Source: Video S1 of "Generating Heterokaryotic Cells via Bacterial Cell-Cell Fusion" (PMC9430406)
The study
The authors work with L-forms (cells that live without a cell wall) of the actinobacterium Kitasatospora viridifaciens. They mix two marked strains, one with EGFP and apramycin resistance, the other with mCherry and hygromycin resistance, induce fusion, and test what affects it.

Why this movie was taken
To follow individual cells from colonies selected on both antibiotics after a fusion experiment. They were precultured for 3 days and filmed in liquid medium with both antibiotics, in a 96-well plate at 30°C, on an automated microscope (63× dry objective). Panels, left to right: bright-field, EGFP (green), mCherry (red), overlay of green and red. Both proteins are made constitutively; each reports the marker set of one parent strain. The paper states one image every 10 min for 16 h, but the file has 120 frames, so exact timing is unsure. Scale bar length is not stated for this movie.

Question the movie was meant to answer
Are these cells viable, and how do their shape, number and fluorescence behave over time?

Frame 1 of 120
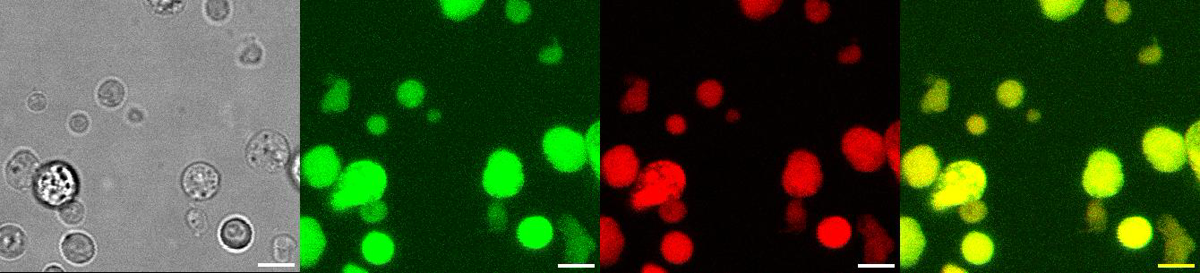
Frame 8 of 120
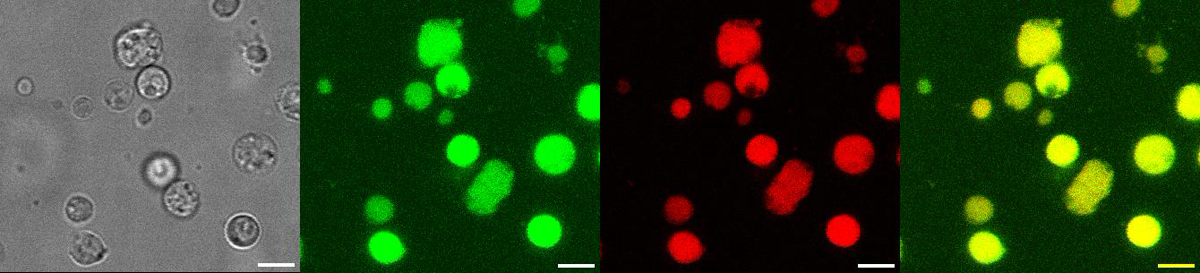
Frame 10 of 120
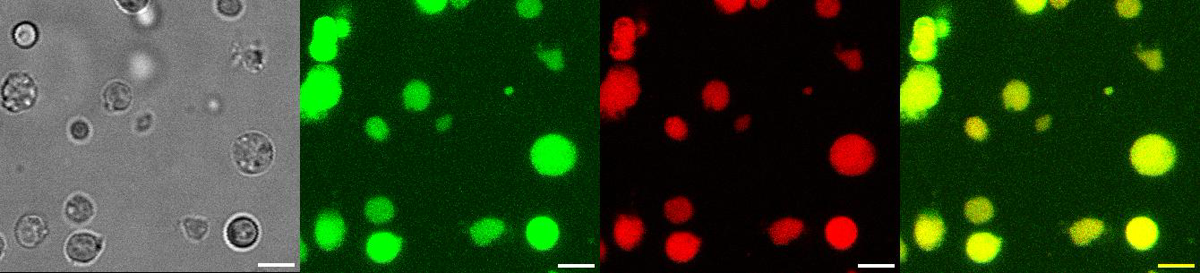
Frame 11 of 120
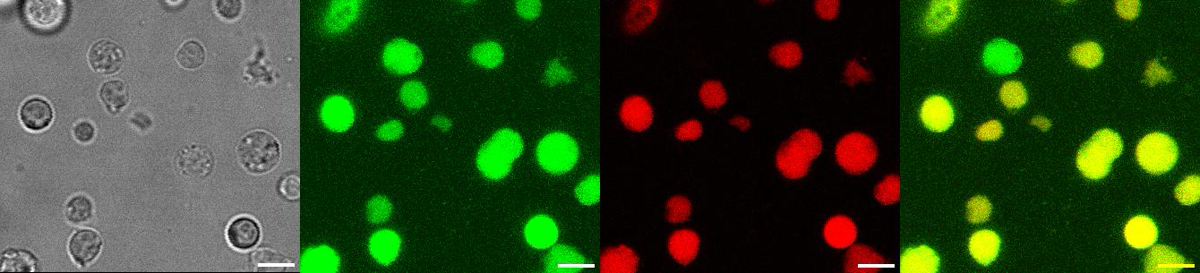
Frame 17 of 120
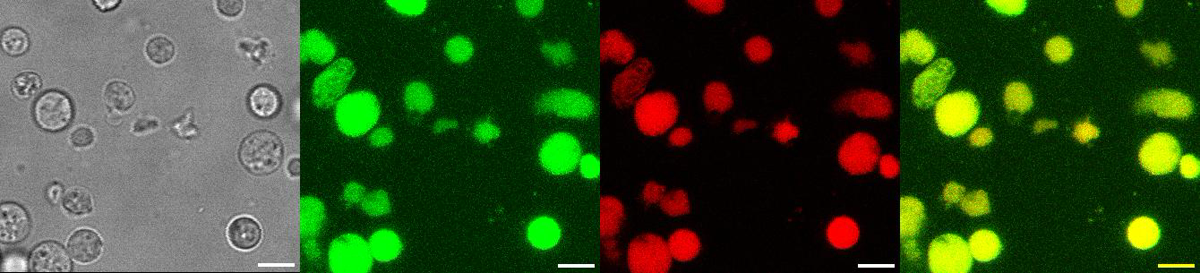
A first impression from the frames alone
A low EGFP:mCherry ratio may mark deforming or proliferating cells before much light exposure. Seen: the small resident that later turns three-cornered and divides (frames 57-66) is already mCherry-rich relative to most spheres in the first frames. The spiky cell that has newly drifted in by frame 17 is also clearly mCherry-rich, and the ragged upper-right cell is low in EGFP early. Inference: bleaching in this field cannot easily explain a low ratio in a new arrival, so the ratio may record growth history or marker dosage. The rule is not absolute: lobed arrivals around frame 48 are less mCherry-shifted and the tiny cluster at frame 35 is EGFP-bright. Numbers are few.

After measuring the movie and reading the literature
Early redness not shown to forecast cell division
Two redder-than-average wall-less bacteria were misshapen or later changed shape, but only one of four followed cells that deformed began unusually red, so early colour is not shown to mark the cells about to multiply.

The decisive test, first-sight ratio against later division, rests on seven unsaturated residents and one founder in another movie, and it does not support the claim.

L-forms of a two-colour fusant should vary in colour: they are polyploid and split irregularly, so daughters may inherit unequal numbers of the green-marked and red-marked chromosomes. Does a red-leaning balance, before much light exposure, pick out cells about to multiply?

Two of the three named cells do lean red. The small resident left of centre has a log2 EGFP/mCherry of -0.27 in frames 1-3, about two standard deviations below others of equal mCherry. The spiky arrival at frame 17 is -0.28, the lowest of 53 unsaturated arrivals. Long exposure in this field cannot explain either. The third, the ragged upper-right cell, is merely dim in both colours, +0.05 to +0.09 until about frame 25.

The rule fails among cells whose fate is seen. Deforming residents start at -0.27, +0.03, -0.04 and +0.05; those staying round at -0.03, -0.06 and +0.10. Only one of four deformers is low. In s0003, which matches Fig. 3, the single founder starts at +0.03 and is not red-shifted when lobed.

Drifting arrivals can be tested for present shape only, and the answer depends on the classifier. An automatic outline rule made irregular cells greener (45 against 44 cells, p=0.048), but it filed the spiky cell as round. Scored by eye on red-channel crops, irregular cells are slightly redder: median +0.065 (n=29) against +0.19 (n=14), p=0.29. The low tail favours the claim: five of 29 clear irregular arrivals lie below -0.1 and none of 14 clear round ones. It weakens to five of 29 against three of 24 when ambiguous cells are counted as round. I therefore claim neither direction; a modest effect is not excluded.

Two things strengthen the impression by eye. Bright spheres are clipped in EGFP. And after about frame 25 every traced resident loses EGFP relative to mCherry, ragged ones ending somewhat lower, a later pattern of separate and untested cause.

The best reading is ordinary variation in marker balance, with two vivid cells noticed because they were misshapen. The paper attributes colour differences to unequal chromosome ratios and the group's perspective expects uneven inheritance; cause is not measurable here. Neither, in the passages read, links ratio to growth. Raw images and many followed founders would be needed.

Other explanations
1. Low ratio marks growing cells. For: small resident and spiky arrival; low tail of clear arrivals all irregular (5 of 29 vs 0 of 14). Against: 3 of 4 resident deformers and the s0003 founder are ordinary; by-eye p=0.29; automatic rule gives the opposite sign. About 8%.
2. Display, focus and motion. For: clipping, blur and halos in arrivals, unknown black levels; some very green arrivals are dim or hazy. Against: the small resident is unsaturated and stays lowest at all offsets. About 30% as main source of the arrival spread; untested because raw data are missing.
3. Later EGFP loss read back into early frames. For: all seven traced residents hold to about f25 and then fall; fits the upper-right cell. Cannot explain the small resident at frame 1 or the f17 arrival.
4. Earlier dilution with different protein maturation. Not testable here; about 5%.

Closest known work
Nearest: PMC9430406 (source, passages read): same cells; unequal chromosome ratio offered for colour differences; no link from single-cell ratio to proliferation. PMC7760116 (passages read): same group's perspective; division probably spreads chromosomes unevenly; no imaging test. PMC10813599 (passages read): fluorescent proteins in B. subtilis L-forms; no two-marker fusants or fate. PMC3796512 (not opened; abstract): maturation of GFP and mCherry varies between E. coli strains. Left as new: only the proposed link to growth, which is not shown here.

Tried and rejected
My first arrival test (outline rule; integrated ratio and brightness-matched subset gave the same sign) suggested irregular cells are greener; dropped as evidence because it misclassed ragged cells. Repeated by eye on shuffled mCherry-only crops: sign reverses, no significance. That scoring was not fully blind, since I had seen some of these cells in colour. Offsets: small resident stays the outlier. Positive controls: the measure finds the two low cells, the EGFP-rich frame-35 cluster (+0.9 to +1.1) and the late fall. Not possible: raw intensities, fates of drifting cells, recovery of clipped EGFP. Some cells may be counted more than once.

